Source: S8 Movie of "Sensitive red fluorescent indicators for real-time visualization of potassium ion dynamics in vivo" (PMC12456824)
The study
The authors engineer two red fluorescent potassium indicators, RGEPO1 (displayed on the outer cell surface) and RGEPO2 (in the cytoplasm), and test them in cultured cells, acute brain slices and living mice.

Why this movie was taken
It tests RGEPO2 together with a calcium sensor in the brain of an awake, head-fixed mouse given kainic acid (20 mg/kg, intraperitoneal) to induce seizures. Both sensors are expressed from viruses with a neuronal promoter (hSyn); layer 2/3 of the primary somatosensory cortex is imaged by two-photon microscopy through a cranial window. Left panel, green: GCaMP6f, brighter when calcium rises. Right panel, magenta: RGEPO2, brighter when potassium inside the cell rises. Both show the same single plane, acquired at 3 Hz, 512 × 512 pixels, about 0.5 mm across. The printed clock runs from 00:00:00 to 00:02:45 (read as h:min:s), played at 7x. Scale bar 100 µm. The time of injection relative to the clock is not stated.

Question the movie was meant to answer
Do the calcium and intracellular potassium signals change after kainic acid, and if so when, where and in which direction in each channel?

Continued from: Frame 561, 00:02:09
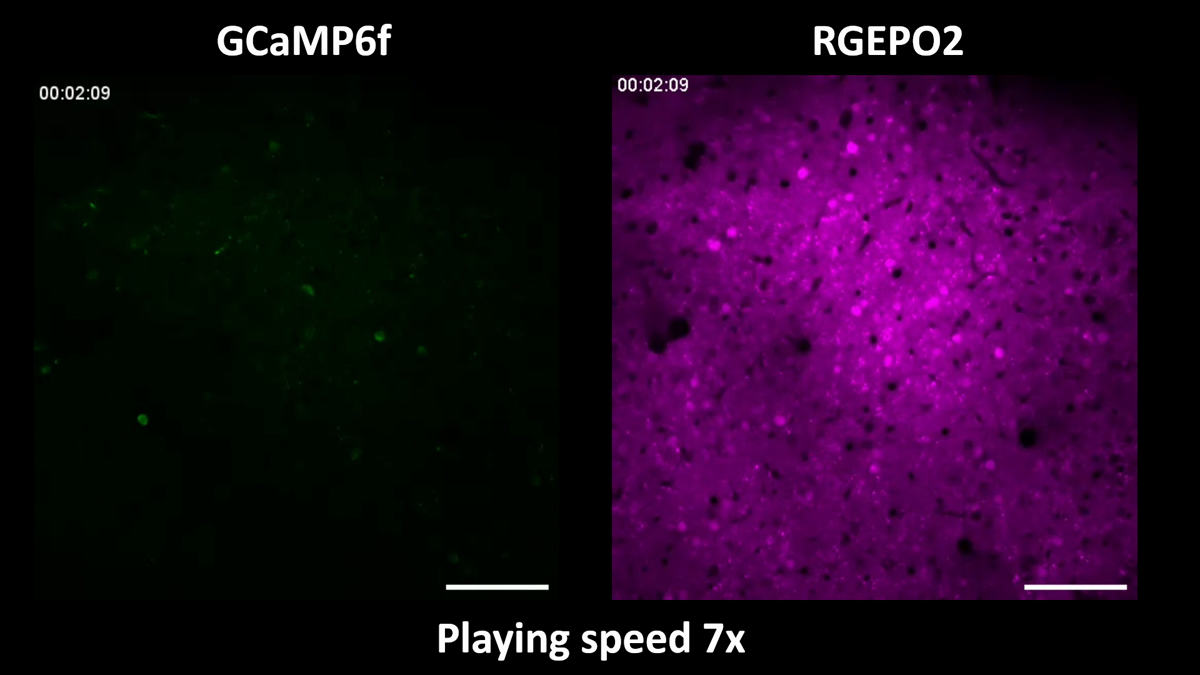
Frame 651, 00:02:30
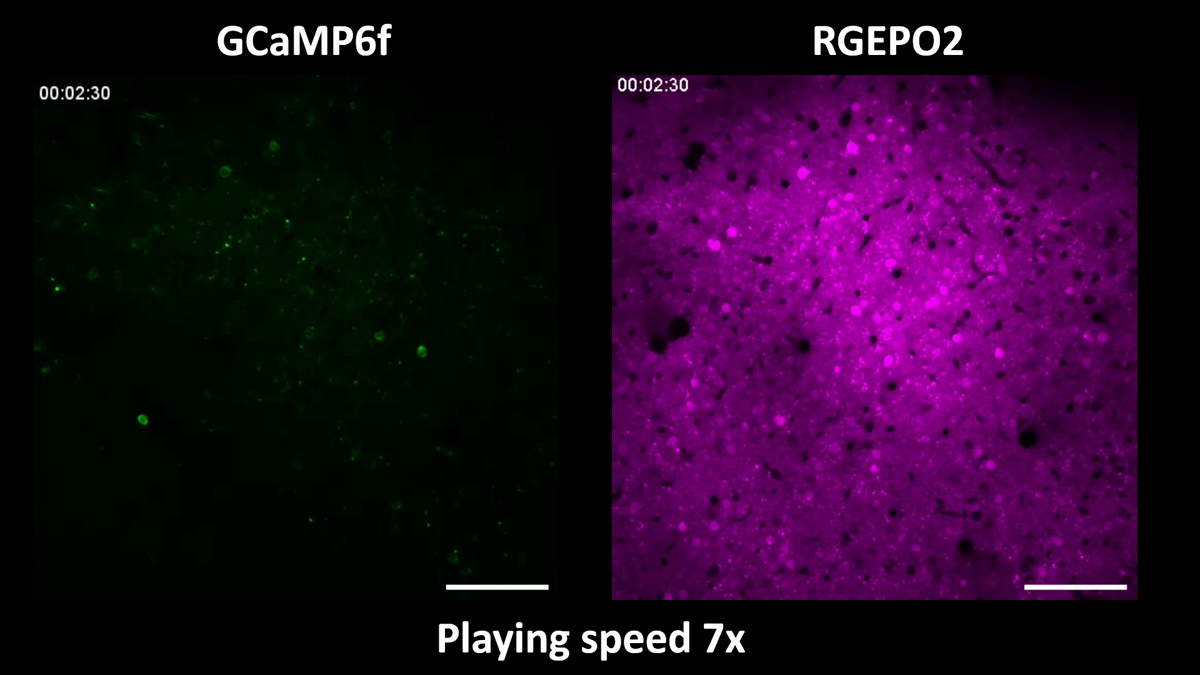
Individual neurons and small processes are becoming active again, still without acting together. One soma that was faint in GCaMP6f at 129 s is bright by 132 s and remains so to 150 s, while another becomes a clear ring by the end. Across the neuropil, calcium-bright puncta, probably dendritic segments or boutons, roughly triple in number; some come and go within seconds and others persist. This scattered activity fits sparse spiking and synaptic input as excitability returns, with kainic acid possibly still adding drive. The sustained soma may instead be firing persistently or clearing calcium poorly.

Movement explains less here than before: RGEPO2-filled somata and capillaries hold their places except for brief shifts near 139 and 148 s, which reverse. The central soma that appeared during the 128 s shift has faded, so it was more likely a focus change.

RGEPO2 rises by a further 6% over these 20 s, in the same plane, in somata and neuropil alike. Internal potassium thus still seems to be climbing, slowly, so the Na⁺/K⁺-ATPase outpaces both leak and the efflux from this sparse activity. No second wave or seizure-like synchrony is visible.

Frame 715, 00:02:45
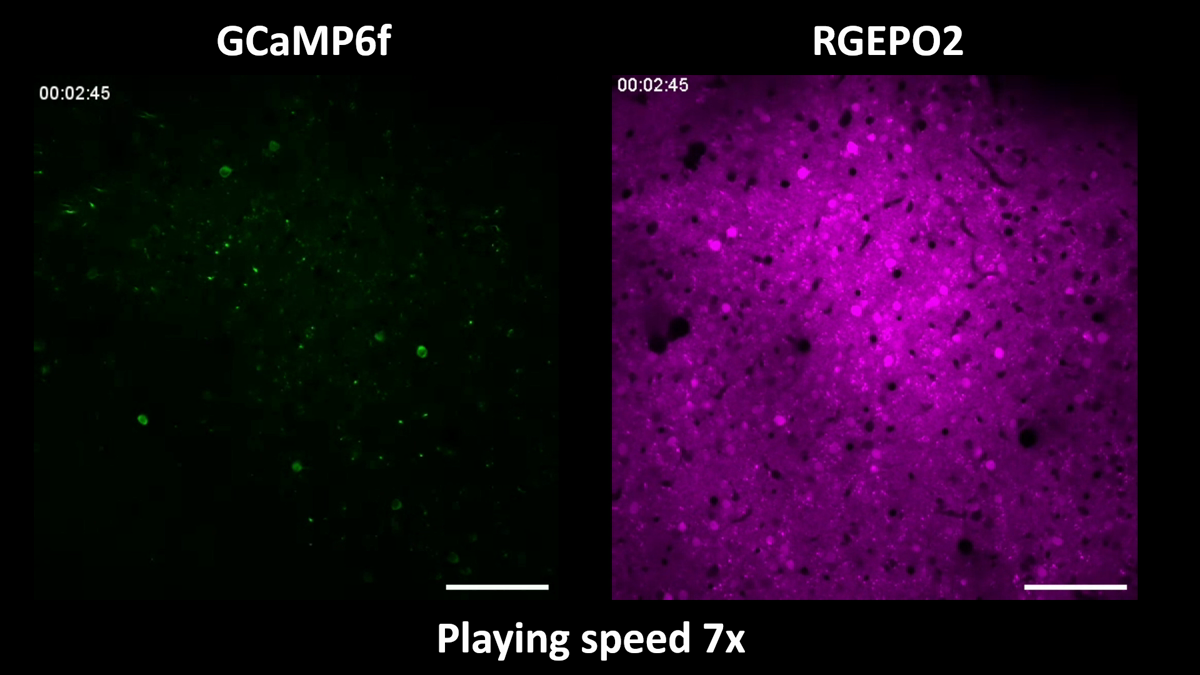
The neurons are gradually regaining local activity while internal potassium goes on recovering. More calcium-bright puncta and short processes appear across the upper neuropil, some flickering at changing sites and others persisting. One soma, barely visible at 150 s, becomes distinct by about 159 s and stays so to the end. RGEPO2-filled somata and capillaries hold their places throughout, so this is probably real calcium entry during sparse spiking and synaptic input, with excitability returning. The two brightest somata stay loaded, which fits persistent firing or poor calcium clearance. Nothing is synchronised, and no second wave forms.

RGEPO2 rises another 3% or so, as expected if the Na⁺/K⁺-ATPase still outpaces efflux under such light activity, and ends about 12% below its level just before the wave.

Over the whole movie, calcium rose in a single travelling wave, and apparent potassium loss followed it across the field within about a second, deepened for 40 s, and reversed from about 84 s. Depth drift since the start and possible bleaching blur how complete the recovery is, and without electrical recording or a known injection time, spreading depolarization and its link to kainic acid remain inferences.

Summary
Layer 2/3 neurons keep potassium high and calcium low with pumps, and a strong depolarization runs both gradients down. From 0 to 24 s, activity was sparse and unsynchronised. At 25 s a front of calcium entry appeared at one edge. It crossed the field at 3-4 mm/min by about 33-35 s, engaging somata and neuropil together, probably as a spreading depolarization. Calcium then fell quickly from its peak but stayed partly elevated.

RGEPO2 fell in a matching wave that trailed the calcium front by about 0.75 s at each site: down about 13% after 1 s, 20% after 2 s and 30% after 5 s. It then faded more slowly to about half its starting level by 70-80 s, consistent with potassium leaving faster than the Na⁺/K⁺-ATPase could recover it. Neuropil cleared its calcium before somata. RGEPO2 turned upward from about 84 s, first where the wave had entered and 6-9 s later near its exit, while GCaMP6f collapsed almost everywhere by 99 s. The cortex then stayed nearly silent. From about 125 s scattered somata and processes raised calcium again without synchrony, and RGEPO2 rose slowly to the end.

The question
The movie answers most of it. Calcium rises in one wave that enters at 25 s, is mid-field at 29-30 s, has largely crossed by 35 s and reverses by 99 s. RGEPO2 falls, the direction expected for intracellular potassium loss, in the same places and order, starting within a second of the calcium rise; tissue ahead of the wave hardly changes. It reverses from about 84 s and ends about 12% below its level before the wave. A brief depth shift near 119 s returned to nearly the same plane, so the late rise is not a change of cells.

In the study's companion movie of a mouse given kainic acid, RGEPO1 on the outer cell surface brightens with a similar calcium wave, as expected if potassium moves out. Without injection time, vehicle control or electrical recording, kainic acid's role and seizure remain unproven; acidification or swelling could account for part of the RGEPO2 fall.

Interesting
1. The wave moves at 3-4 mm/min and is followed by near-silence. Seizures from systemic kainic acid can end in spreading depolarization that then suppresses them (PMC8044138), but no seizure is seen here before the wave. I am confident of the speed, less of the identity. Recording DC potential and field activity would separate this from a slow ictal wavefront.

2. Calcium and potassium part company: calcium peaks within 1-2 s and drops back, while RGEPO2 keeps falling for 40 s and is still not fully back at 165 s. Neuropil loses calcium before somata, and one flank clears later than its time of invasion predicts. The sequence is clear; the mechanism is a guess. Voltage imaging with dendrite- and soma-targeted calcium sensors could test it.

3. RGEPO2 recovery begins as the remaining calcium collapses and spreads roughly in the order of invasion, suggesting repolarization that lets pumps refill the cells. I am moderately confident, because spreading depolarization also acidifies brain tissue for tens of seconds (PMC5430878) and pH could recover on a similar course. A potassium-insensitive RGEPO2 mutant, a pH sensor and partial Na⁺/K⁺-ATPase inhibition would help distinguish these.

